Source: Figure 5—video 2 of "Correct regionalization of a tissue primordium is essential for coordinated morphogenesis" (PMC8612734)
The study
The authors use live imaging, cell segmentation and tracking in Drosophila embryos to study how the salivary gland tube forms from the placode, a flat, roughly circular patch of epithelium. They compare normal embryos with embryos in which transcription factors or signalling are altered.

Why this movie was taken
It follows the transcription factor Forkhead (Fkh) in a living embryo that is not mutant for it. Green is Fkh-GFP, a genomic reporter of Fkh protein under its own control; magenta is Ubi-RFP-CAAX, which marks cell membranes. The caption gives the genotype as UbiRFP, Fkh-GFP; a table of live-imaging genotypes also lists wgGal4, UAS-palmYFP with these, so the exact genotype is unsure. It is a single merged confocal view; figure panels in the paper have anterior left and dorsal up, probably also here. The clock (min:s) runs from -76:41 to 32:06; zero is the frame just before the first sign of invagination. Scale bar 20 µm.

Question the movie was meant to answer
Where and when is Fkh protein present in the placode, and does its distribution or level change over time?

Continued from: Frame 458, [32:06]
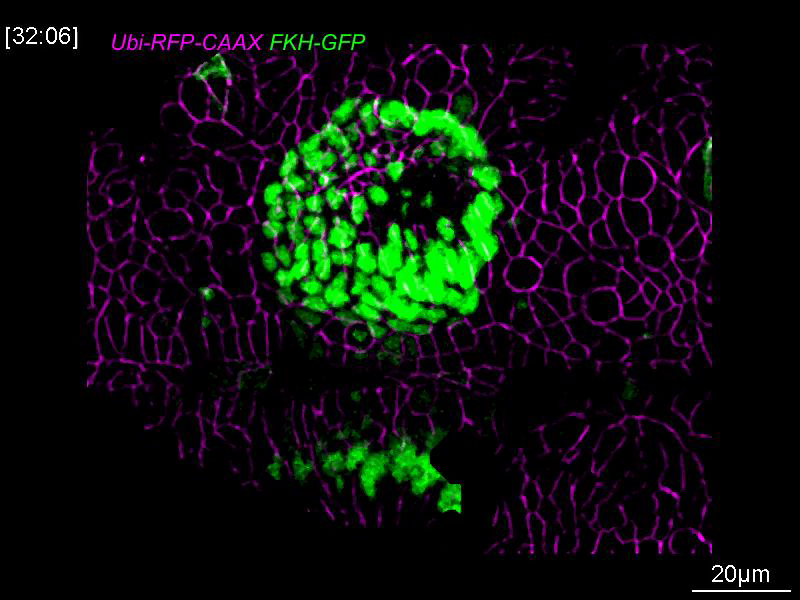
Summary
The salivary gland placode builds up Fkh before it folds. From other work, Scr switches on *fkh*, and Fkh is needed for apical constriction and invagination. At -76:41, Fkh-GFP already fills about 40 nuclei in a compact group, brightest centrally and posteriorly. Between about -62 and -43 min, cells at the anterior and anterior-ventral edge divide into daughters with Fkh-positive nuclei. Between -34 and -9 min, anterior, anterior-dorsal and ventral nuclei gain Fkh, making a nearly circular field of about 90 visible nuclei, while the epithelium shows no pit. Posterior nuclei brighten at the same time, so the gradient does not flatten before folding.

From about -9 min, dorsal-posterior cells form a cluster of outlines with little nuclear signal between them; these shrink clearly from about -5 min, from 8 to about 5 µm² by 9 min, probably because apices constrict while nuclei lie deeper. This region probably dips from about 5 min, and a distinct pit develops between about 18 and 28 min, flanked ventrally by elongated nuclei pointing toward it. Its widening then stops in this section, and narrow cells align along its anterior-dorsal side. Fkh remains high around it, without visible decline. The placode drifts anteriorly throughout; in the last hour at least, the surrounding ectoderm moves the same way.

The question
Fkh is present in placode nuclei more than an hour before invagination. It starts with a central and posterior bias, extends anteriorly and ventrally as levels rise, fills nearly the whole placode before folding and persists through early invagination. This fits fixed-tissue work in which Fkh starts around the future invagination point and spreads radially (PMC6089598), although its onset precedes this movie. Anterior nuclei average about half the brightness of posterior ones at -77 and again at -9 min, and then roughly double by the end, when they still trail the posterior-ventral group. The posterior limit is sharp throughout, apart from one faint nucleus just beyond the dorsal-posterior edge.

The movie answers where and when clearly for this embryo: compare -76:41, -33:53, 05:21 and 32:06. It answers level only partly. Nuclear signal rises while membranes and background outside the placode do not, so an increase is likely. But by the end over half of posterior nuclei are at the top of the display range, so their later level, and how far anterior cells catch up, cannot be read. Nuclear depth, tissue tilt and crowding also affect brightness, reporter maturation delays detection, and *fkh* transcription is not shown. The movie also cannot show that the Fkh pattern causes the folding pattern.

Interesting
1. Fkh looks strongest posterior-ventrally, but the pit forms further dorsal. Fkh covers the whole field when only a local patch constricts, so its presence alone does not set the site. Time since onset, or another factor such as Hkb, which with Fkh raises *fog* expression (PMC6089598), may matter more. The brightness mismatch itself is uncertain: nuclei of the constricting cells lie out of the section, and posterior signal saturates. Tracking each cell's three-dimensional nuclear Fkh and apical area, and inducing *fkh* uniformly or later, would test this.

2. Rounded cells at the placode's margin show faint or no Fkh-GFP, and their daughters regain compact Fkh-positive nuclei within about two to four minutes. That is probably too fast for new synthesis, so daughters probably inherit the protein. Some rounded cells hold a compact spot, as if Fkh stayed on mitotic chromosomes, as mammalian FoxA1 does (PMC3600745); others look empty, so retention is uncertain. Division at the edge is well supported. A histone marker with photobleaching of Fkh-GFP would distinguish retention, re-import and new synthesis.

3. The posterior limit is sharp, whereas a weak Fkh row lies ventrally. From other work, EGF signalling from the ventral midline inhibits Fkh in future duct cells (PMC12043239), so these cells may be partly repressed. Confidence is low, as faint spots could include debris. Duct markers, nascent *fkh* RNA imaging and EGFR inhibition would test it.

